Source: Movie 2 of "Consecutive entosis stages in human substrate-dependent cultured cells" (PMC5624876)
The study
The authors examine entosis, in which one live cell enters a neighbouring cell, in two adherent human tumour lines, MCF7 (mammary adenocarcinoma) and A431 (epidermoid carcinoma). They use light, confocal, electron and time-lapse microscopy, and in separate experiments drugs against actin, microtubules and the Golgi apparatus.

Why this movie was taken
It appears to belong to the time-lapse set made to follow individual cell-in-cell structures in living monolayers. The caption says only "Movie 2". The cells are probably untreated MCF7, the only line in the time-lapse methods, but A431 cells were also filmed. Single transmitted-light view, apparently without fluorescent markers; the pink-brown tint is not a reporter. The methods give one image per hour for up to 80 h, with a x20 objective, starting from structures chosen about 15 h after plating. The file has 50 frames; no clock or scale bar is visible in the frames supplied, so its exact timing and scale are unknown.

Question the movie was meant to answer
How do the inner and outer cells of a cell-in-cell structure change in shape, size and appearance over time, and what becomes of each?

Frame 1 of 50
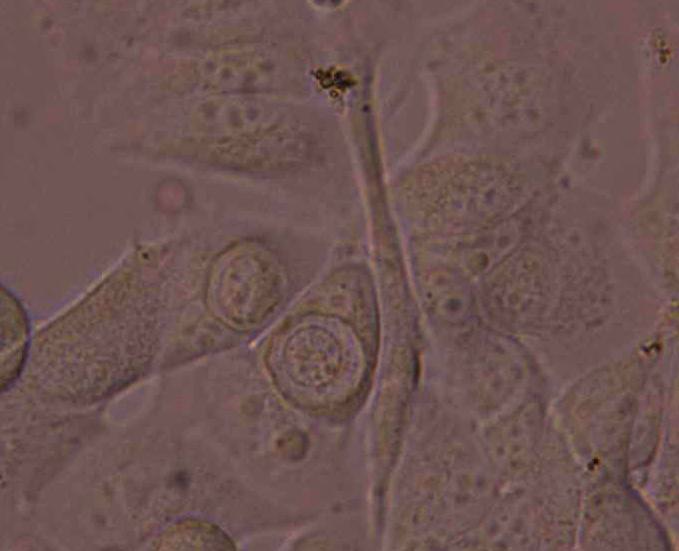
A monolayer of adherent carcinoma cells here holds what look like two cell-in-cell structures. In entosis as described in other work, cadherin junctions join two live epithelial cells, and RhoA-ROCK-driven actomyosin contraction helps the stiffer cell push into its softer neighbour. It ends up in a vacuole lined by host membrane. It may survive there for hours, divide or escape, but often the host recruits LC3 to the vacuole, fuses lysosomes with it and digests the occupant. The movie asks which course these pairs take, and what becomes of the hosts.

Engulfment already looks complete at this first frame. In the central pair, a rounded cell sits within a host whose remaining cytoplasm tapers away to one side of it, beside a spindle-shaped neighbour. The occupant has a smooth outline, and a paler zone surrounds its granular centre. That centre could be its nucleus within clear cytoplasm, or a condensed cell body within a fluid-filled vacuole; one frame cannot decide. A second granular body, ringed by a double outline, lies in the cell alongside. It is probably another internalised cell, though a large nucleus or a cell lying on top could look similar. Neither occupant is visibly fragmented, so both are probably intact and at an early stage. Most surrounding cells remain flat and spread, with smooth nuclei and dark nucleoli, so the monolayer appears healthy.

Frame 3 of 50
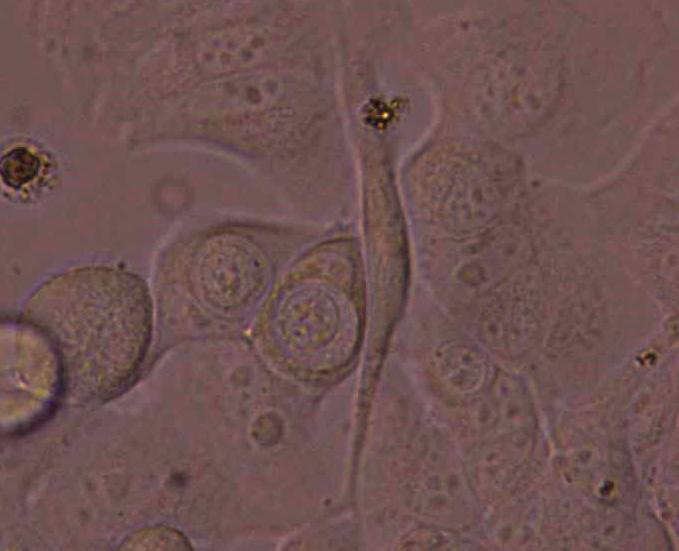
Both cell-in-cell pairs persist while the cells around them remodel. The central occupant stays round with the same pale zone, and its host still tapers above it, so neither escape nor breakdown has begun. The granular centre keeps its size, outline and dark spots, which slightly favours a nucleus with nucleoli over a condensed cell.

To its left, the elongated granular cell first shows a distinct border with its neighbour, then retracts its far side and rounds up. The second granular body lies on the neighbour's side of that border. It keeps its double outline, which fits an occupant in a vacuole, and dark nucleolus-like spots lie beneath it in the same cell, as they would if the host's own nucleus had been pushed aside. One frame cannot settle that.

The rounding probably reflects cortical actomyosin contraction with loss of substrate adhesion. It could precede mitosis, detachment or entry into another cell; no chromosomes or invasion are visible yet. The spindle-shaped cell also shortens its thick upper end, showing active motility.

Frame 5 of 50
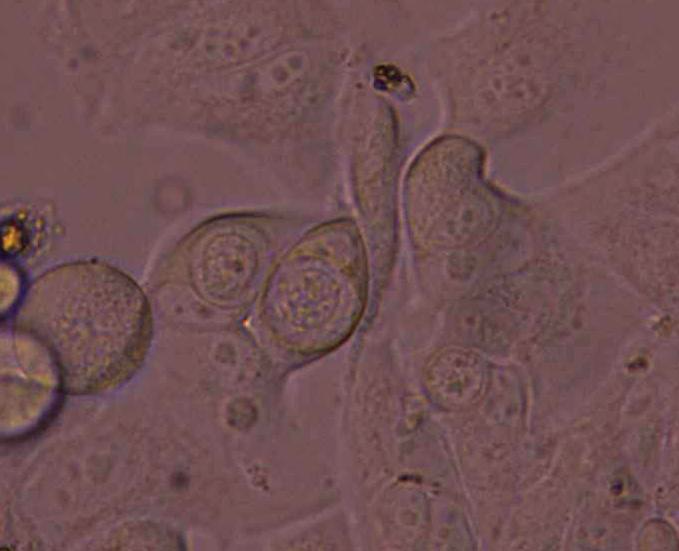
The central pair remains early in its course, with no sign of digestion: the occupant is still whole inside its host, and its granular centre looks broader with a thinner pale rim. A dying cell would be expected to shrink from its vacuole wall, so this argues against degradation, although a focus shift could alter the rim. The host's cytoplasm stays packed into a cap at one end, where its displaced nucleus may lie. The double-ringed body in the adjoining cell also persists, still unresolved between occupant and nucleus.

Outside the pairs, the cell that was rounding is now nearly spherical, with no distinct nuclear outline. That fits mitotic entry, but detachment is equally possible without visible chromosomes. Beyond the spindle cell, another cell draws in one side into a thick, notched dome overlapping its neighbour. Cortical contraction probably drives this; it could be simple retraction or the start of an invasion, since no enclosing vacuole is visible. The spindle cell continues shortening, its lower tail thinning.

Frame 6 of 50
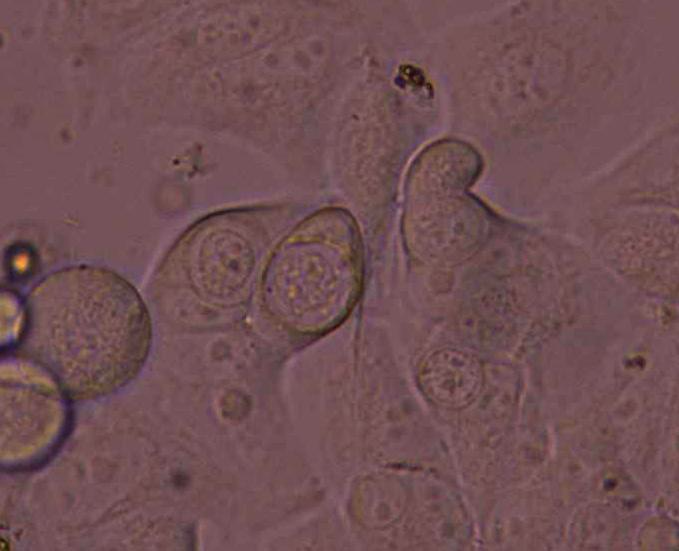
The cell beyond the spindle cell is contracting unevenly: its notch has deepened into a waist between a smooth, rounded upper lobe and a broader lobe that appears to hold the nucleus. Local actomyosin tension at the waist, pushing cytoplasm into the less constrained lobe, could produce this shape. A cell squeezing into a neighbour can also look like this, but no vacuole rim surrounds either lobe, so invasion remains a guess. Cytokinesis is unlikely, since the cell did not first round up.

The spindle cell has reversed its earlier shortening. Its upper body is broader and fainter, as expected if it has re-adhered and flattened, so its contraction was a passing phase of motility.

Both candidate pairs persist. The central occupant still fills its vacuole without fragmenting, and its host keeps the cytoplasmic cap. The large spherical cell stays round with no chromosome plate or furrow, leaving mitosis and detachment both open.

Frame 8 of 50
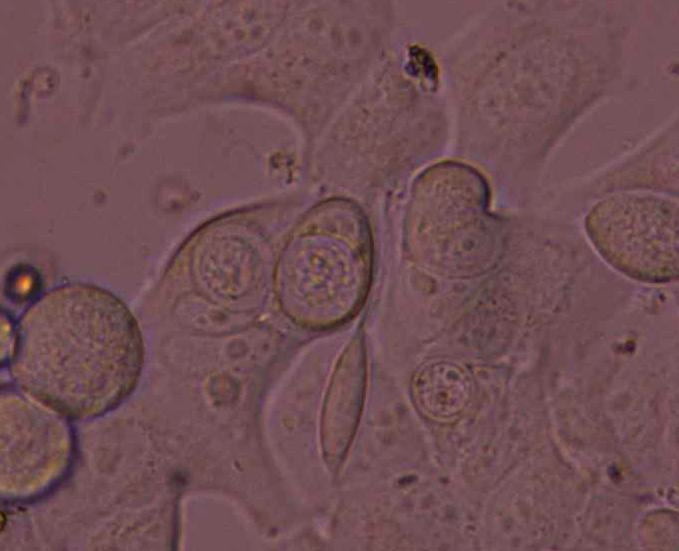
The left pair now looks more like true cell-in-cell: below the double-ringed body, its cell holds a flattened, crescent-like compartment with dark, nucleolus-like spots. This is probably the host's own nucleus, pushed aside by an occupant.

The central host has drawn in its pointed lower corner and become a smooth oval, presumably losing adhesion there while cortical tension rounds it. Its occupant remains whole and nearly fills the space beneath the cap, so digestion is still not evident.

The waisted cell briefly pinched further, then its lobes merged again, leaving a one-sided notch. That reversal favours fluctuating contraction over division or steady invasion. Where the spindle cell's thin tail lay, a compact, tapered body has appeared and then lengthened. Cytoplasm pooling in a retracting tail could explain it, as could a separate small cell.

At the far right, a flat cell has contracted into a thick, lemon-shaped body. The large sphere remains unfurrowed; if frames are hourly, such prolonged rounding weighs against ordinary mitosis.

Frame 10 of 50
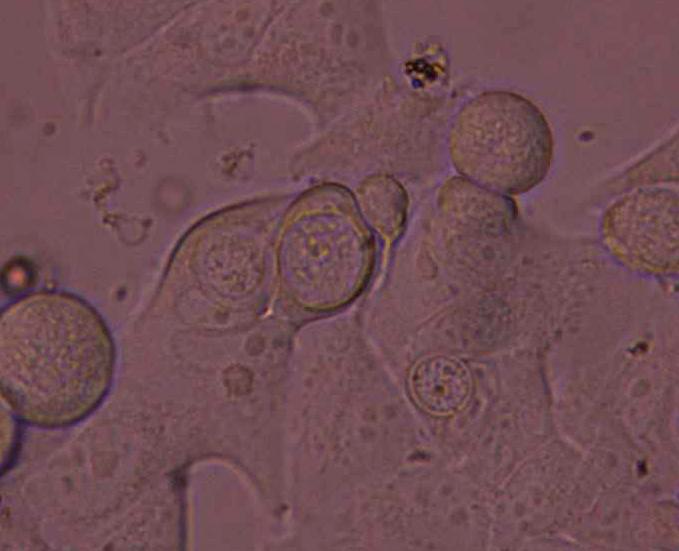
The flat cell above the waisted cell has detached most of its spread edge and rounded up, trailing fine fibres before becoming a smooth sphere. Such fast rounding with retraction fibres fits mitotic entry, but interphase cells losing adhesion round in much the same way and also leave retraction fibres (PMC10165398), and no chromosomes are visible. The sphere now rests on the waisted cell, whose dome has flattened beneath it. This contact could precede engulfment, but so far neither cell encloses the other.

The tapered body slides up beside the central host and contracts into a knob with a thin tail, slightly denting the host. The spindle cell's main body stays spread just ahead of it, with the same dark particle at its upper end. The knob is therefore probably cytoplasm in the spindle cell's trailing process, hauled toward the cell body by actomyosin; a separate small cell remains possible.

The central occupant keeps its width, while the host's cap is pressed thinner beside the knob, so host cytoplasm is probably being shifted around an unyielding occupant. The left pair keeps its crescent-shaped probable host nucleus, so neither pair shows clear digestion.

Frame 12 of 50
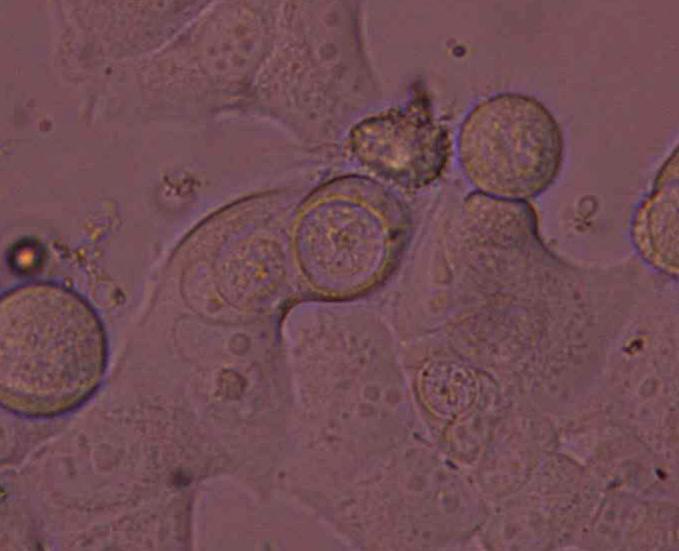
The flat cell just above the central pair collapses, probably beginning apoptosis. It occupies the place of the former spindle cell's spread body and carries the same dark particle, so it is most likely that cell. Its edges first draw in to a wedge, then one frame later it is a compact, dark, rough mass fringed with small blebs and trailing retraction fibres. Blebbing reflects cortex contracting hard and tearing from the membrane. The neighbouring sphere stays smooth, so mere rounding is a poorer explanation, although debris clinging to the dying cell adds roughness. This death is outside the entotic pairs.

The central occupant is unaffected: still round, whole and similar in size. Its host has regained a drawn-out lower corner and a wider cap, so it loosens and re-adheres. The knob beside it vanished just before the collapse, probably by emptying into the spread cell or flattening beneath it.

In the left pair, the probable host nucleus now lies beside the granular body rather than beneath it, suggesting the two shift within one cytoplasm. Below the waisted cell, a spotted, ringed disc keeps its outline while the cell around it becomes angular. It may be a third internalised cell, since it is far more granular than the smooth nuclei of flat neighbours.

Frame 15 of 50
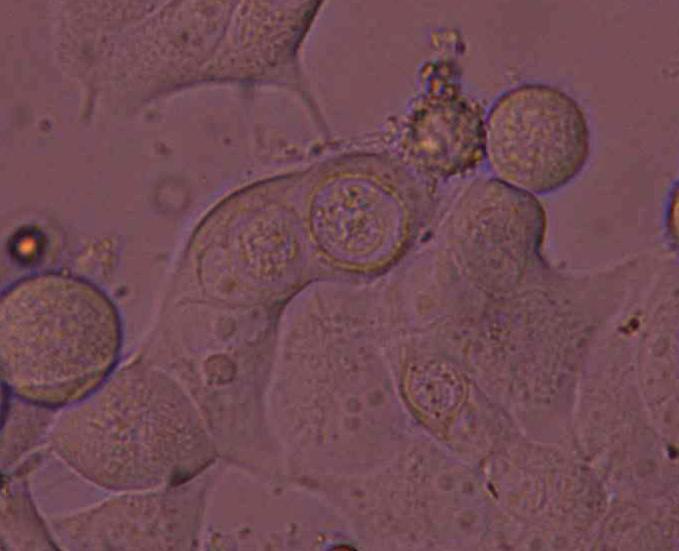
The central occupant may be starting to change inside: its centre has coarsened into a cluster of dark granules and small vesicle-like spots, clearest in the last two frames, while its rim and diameter hold. Early vacuolisation or organelle breakdown could produce this, but so could sharper focus; without shrinkage, digestion is unproven. Its host has flattened, losing the notch against the left pair so that both share one smooth outer edge. Tighter cell-cell adhesion could explain this, though a single host holding both bodies cannot be excluded.

The blebbing cell has become a bead-covered ball shedding particles, supporting apoptosis. It remains tethered by fibres, now touching the smooth sphere, which still shows no furrow.

In the waisted cell, an oval, nucleus-like outline now fills the dome, either a nucleus moving into it or a separate cell pressing in. The spotted disc below it keeps its size as its cell draws out into a teardrop, so it yields little to its host's shape change. Beside the large sphere, a flat cell contracts into a thick polygon, drawing its edges taut.

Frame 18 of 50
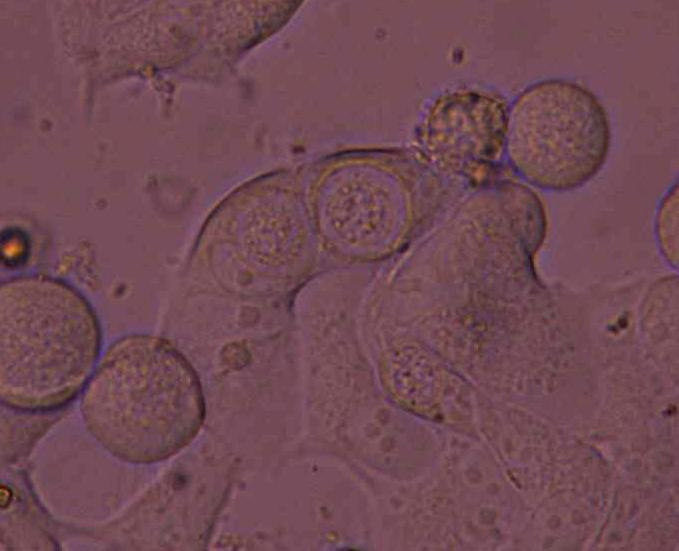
The polygonal cell beside the large sphere completes rounding: its taut corners come in, it passes through an oval, and it ends as a smooth ball. The graded change fits cortical contraction as adhesions let go. Like the other two smooth spheres it shows no chromosomes or furrow, so mitosis and detachment both remain possible.

The two cell-in-cell pairs hold. The notch between their hosts returns and deepens, weakening my single-host alternative and favouring two separate, adhering cells. The central occupant keeps its diameter and rim; its centre is still granular but no more broken up, so there is no sign of advancing digestion.

The dying cell loses its chain of debris, and its coarse beads give way to a finer fringe, perhaps because blebbing is subsiding. Below it, the oval outline in the dome fades as the cell broadens, which favours a shifting nucleus. The spotted disc relaxes to a wider oval inside its tapered cell. It could be that cell's own nucleus, but its many fine granules resemble the two occupants more than the smooth nuclei of flat neighbours.

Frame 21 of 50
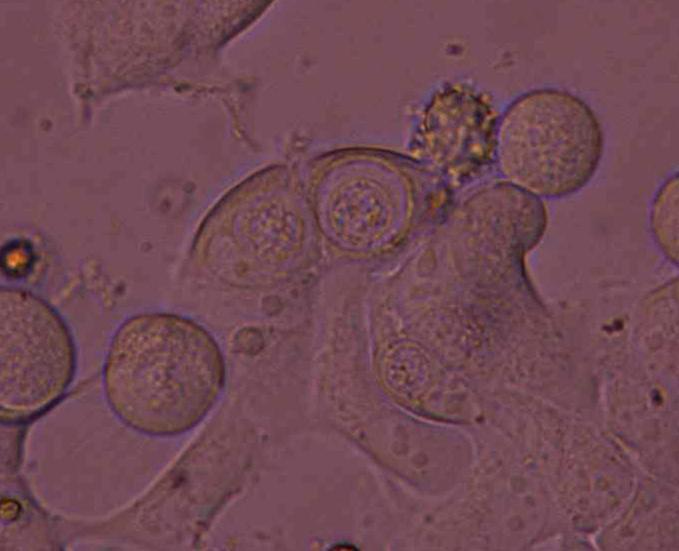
The most recently rounded cell loosens its contact with the large sphere: it still touches at first, then drifts away toward the pairs, leaving a thin strand that is probably a retraction fibre or residual adhesion. It stays smooth and unfurrowed, so weak substrate attachment explains the movement better than division.

The central occupant's granular centre now has a crisp, slightly smaller circular edge inside its rim. Three nested boundaries fit a nucleus within an intact cell within a vacuole, though early condensation or a focus shift could contribute. The left granular body keeps its size beside a pale compartment with a single nucleolus-like spot. That compartment is probably its host's nucleus, which makes the granular body itself more likely an occupant.

The tapered cell withdraws its long tail and its spotted disc rounds up, with pale compartments holding nucleolus-like spots beside it in the same cell. If one of these is the cell's own nucleus, the disc is a third internalised cell. The border with the waisted cell fades; overlap or contact between the two could explain this. The dying cell narrows and its surface beads coarsen again, so my suggestion that blebbing was subsiding was premature.

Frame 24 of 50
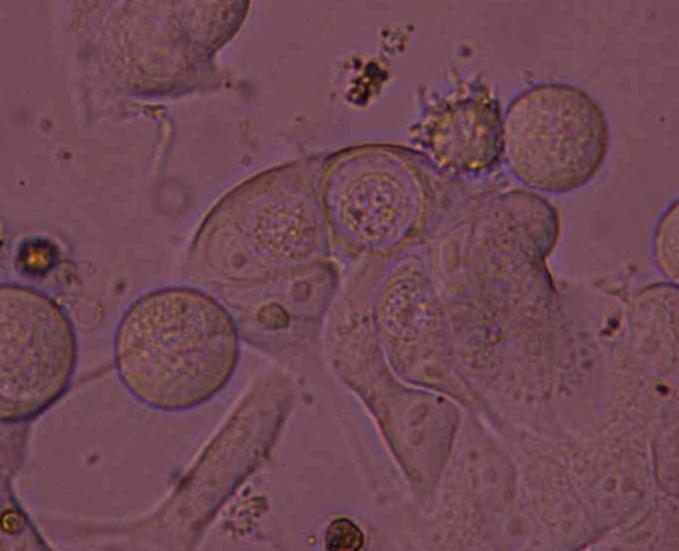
The two cell-in-cell pairs stay stable while the apoptotic cell beside them sheds material. Its beads swell into clumps on the side facing the central host, then a dark cluster lies free nearby and the remaining body is smaller and rounder, with a spiky fringe. This fits release of apoptotic fragments, although the cluster may include the dark particle that had been stuck beside the host.

The central occupant's granular centre blurs and broadens, then regains its sharp edge within the same rim, so the earlier slight shrinkage was probably focus. The left granular body also keeps its size, with its host's pale nucleus beside it.

The tapered cell regains a clear border with the waisted cell and stretches out, which argues against its entering that cell. Its spotted disc slides toward the central host and lengthens, while a pale, nucleolus-bearing compartment stays behind toward the tail. The disc is therefore probably an occupant carried along in a crawling host, rather than that cell's nucleus. Flat cells around it also draw in: one lower lobe narrows to a point and another cell becomes rod-like, probably through actomyosin-driven retraction.

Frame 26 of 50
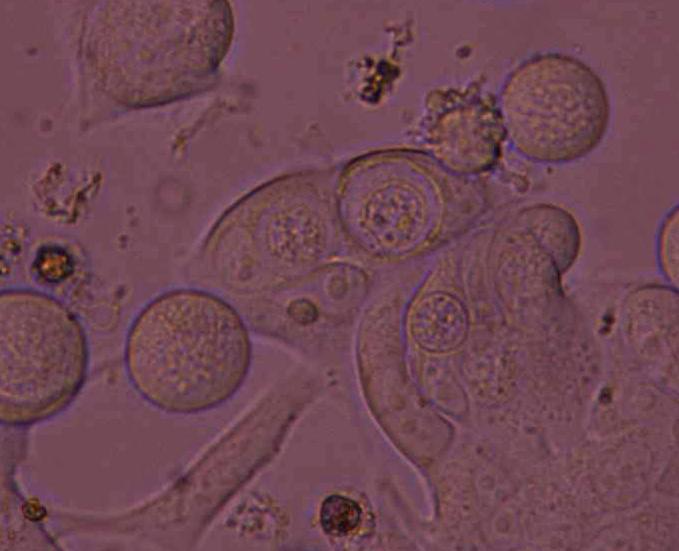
The central host probably keeps its own nucleus alongside the intact occupant: a faint oval with a nucleolus-like spot now shows in the tapering corner of its cytoplasm. This strengthens the cell-in-cell reading and makes the cap a less likely site for that nucleus. The occupant fills the same vacuole, but its granular centre looks slightly smaller, with coarser spots and a wider pale rim. As similar changes reversed earlier, this is not yet evidence of digestion.

The tapered cell shortens, and its spotted disc goes from oval to crisp and round as the cell's stretch relaxes. A smooth, pale oval with a nucleolus-like spot lies beneath it toward the tail, so the cell probably holds both its own nucleus and an occupant. The neighbouring lobed cell bends into a crescent along its flank. This could be the start of wrapping, but ordinary adhesion between two contracting cells explains it equally well.

The waisted cell's upper lobe bulges beyond a sharper notch, probably under renewed cortical tension. The dying cell's blebs regrow as larger beads, and a small cluster extends from its lower side, so its cortex is still being remodelled.

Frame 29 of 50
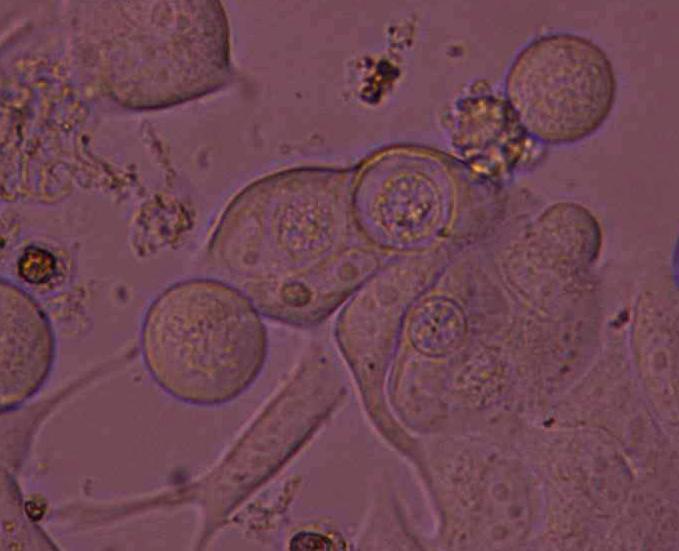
The central occupant remains intact in a vacuole of unchanged width, so there is still no proof of digestion. Its centre has coarser, higher-contrast granules, but its outline broadens and narrows again, so this is no steady condensation; chromatin or organelle remodelling and focus are both possible. The left pair shows no clear change.

The crescent-shaped neighbour abandons its hold on the tapered cell's flank: its rounded lower lobe empties as its body thickens toward the central host, leaving a thin process. That weakens my suggestion of wrapping and favours crawling, with actomyosin drawing cytoplasm forward. The tapered cell loses its pointed lower end and spreads, keeping its round, granular probable occupant.

Beneath the left host, a flat cell gathers its spread edge into a compact, sharply bordered body pressed against the pair. It has its own pale nucleus and a small dense inclusion that it has carried since the first frame, perhaps an ingested apoptotic fragment; this is adhesion, not a new engulfment. The dying cell briefly turns angular and almost bead-free, then blebs again, suggesting its cortex can still contract.

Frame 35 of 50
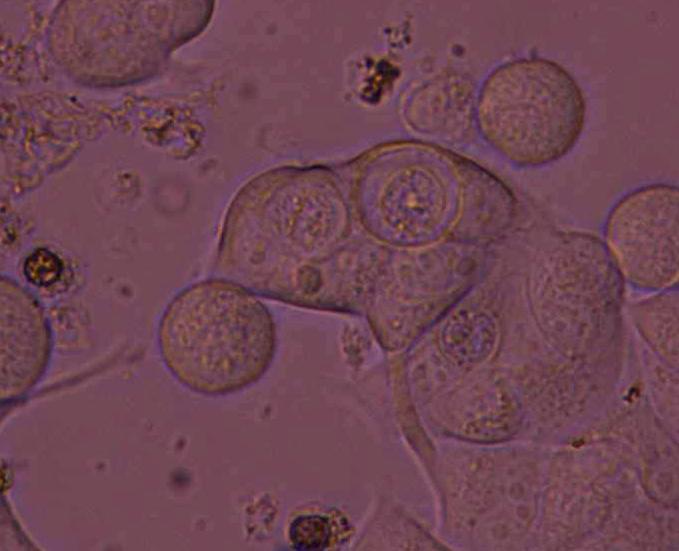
The apoptotic cell beside the central host loses its barrier between one frame and the next: still beaded and highly refractile at frame 30, it is a pale, slightly swollen ghost at frame 31 and never blebs again. This fits secondary necrosis, in which an uncleared apoptotic cell's membrane ruptures and its dense cytoplasm leaks out. Nearby cells do not engulf it.

The rod-like cell retracts its processes, becomes a compact teardrop under the inclusion-bearing cell at frame 32, and a frame later only rough debris and a faint veil remain there. Lysis could explain this. However, a coarse granular patch, absent before, then appears at the border between the inclusion-bearing cell and the crescent-shaped neighbour as that border blurs. Rapid uptake of the dying cell, or of part of it, is therefore possible, although no entry or vacuole was caught.

The central occupant keeps its vacuole width, nested outlines and granular centre, so digestion is still not evident. The left granular body regains a rounder double outline beside its host's pale nucleus. Beyond the debris, a large rounded cell briefly shows a cleft dividing it into two lobes, either two adhering cells or one partly inside another. A smooth sphere settles against the waisted cell, whose upper lobe broadens as its notch smooths out, without enclosing it.

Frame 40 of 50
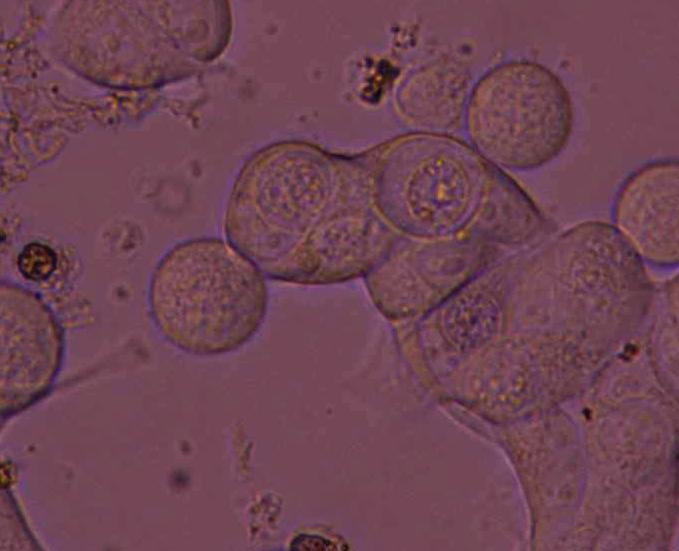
The left pair now reads convincingly as cell-in-cell, because its host contracts and the boundaries inside it sharpen. The host rounds around a granular body with crisp nested outlines, and its own pale nucleus with one nucleolus lies to the side. A dark bar crosses the granular centre for several frames and then fades; the surrounding circular boundary persists, so a nuclear fold is likelier than a metaphase plate.

A curved border now separates this host from the inclusion-bearing cell pressed beneath it. The granular patch near the inclusion has become a defined oval within that second cell. It is coarser than any pale nucleus here, so it is probably internalised material or another occupant. The inclusion itself turns from dark to faint to bright, as a refractile body does when it moves through focus, so this says nothing about digestion.

The central occupant still shows granular remodelling without shrinkage. Its host briefly blunts its pointed end, then re-extends it, so the host remains motile.

The crescent-shaped neighbour shortens and its tail thins, while the tapered and waisted cells draw into a smoother, compact mass. This fits collective actomyosin tension with weakening substrate adhesion; no entry is seen.

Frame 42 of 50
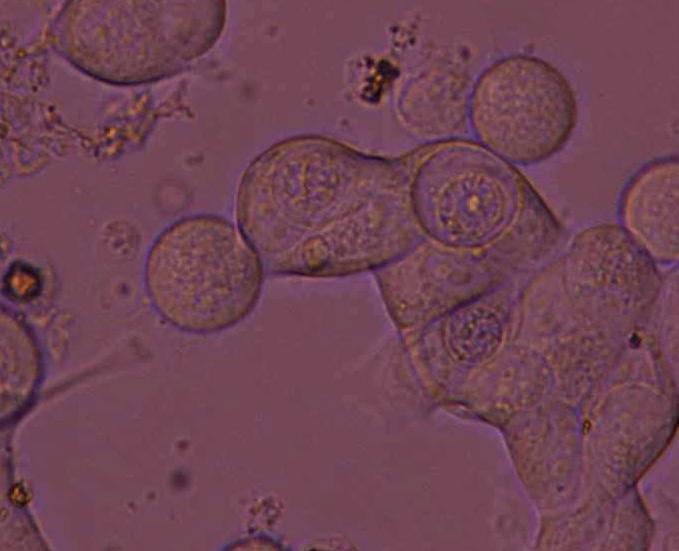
The carcinoma patch below the pairs is contracting and thickening, probably as actomyosin tension outpaces weakening adhesion to the substrate. Between these two frames its long curved edge breaks into scallops, a gap opens on its far side, and individual cells bulge into separate ovals with sharper borders. The cells still hold on to each other.

The central occupant survives as a whole cell: its vacuole keeps the same width and its nested outlines stay crisp. Its granules now form a ring around one bright spot, which could be a nucleolus with peripheral chromatin or a vesicle. Without shrinkage or fragmentation, this still does not show digestion.

The left host and the inclusion-bearing cell beneath it lengthen together toward the central host, so the recent rounding was transient. A border still runs between the left host's granular occupant, where the bar has reappeared, and the granular oval below. The recurrence of this bar without any division fits a fold in a persistent nucleus. The inclusion shows a clear ring, as a particle in a vacuole would. The smooth sphere stays pressed against this pair without being enclosed.

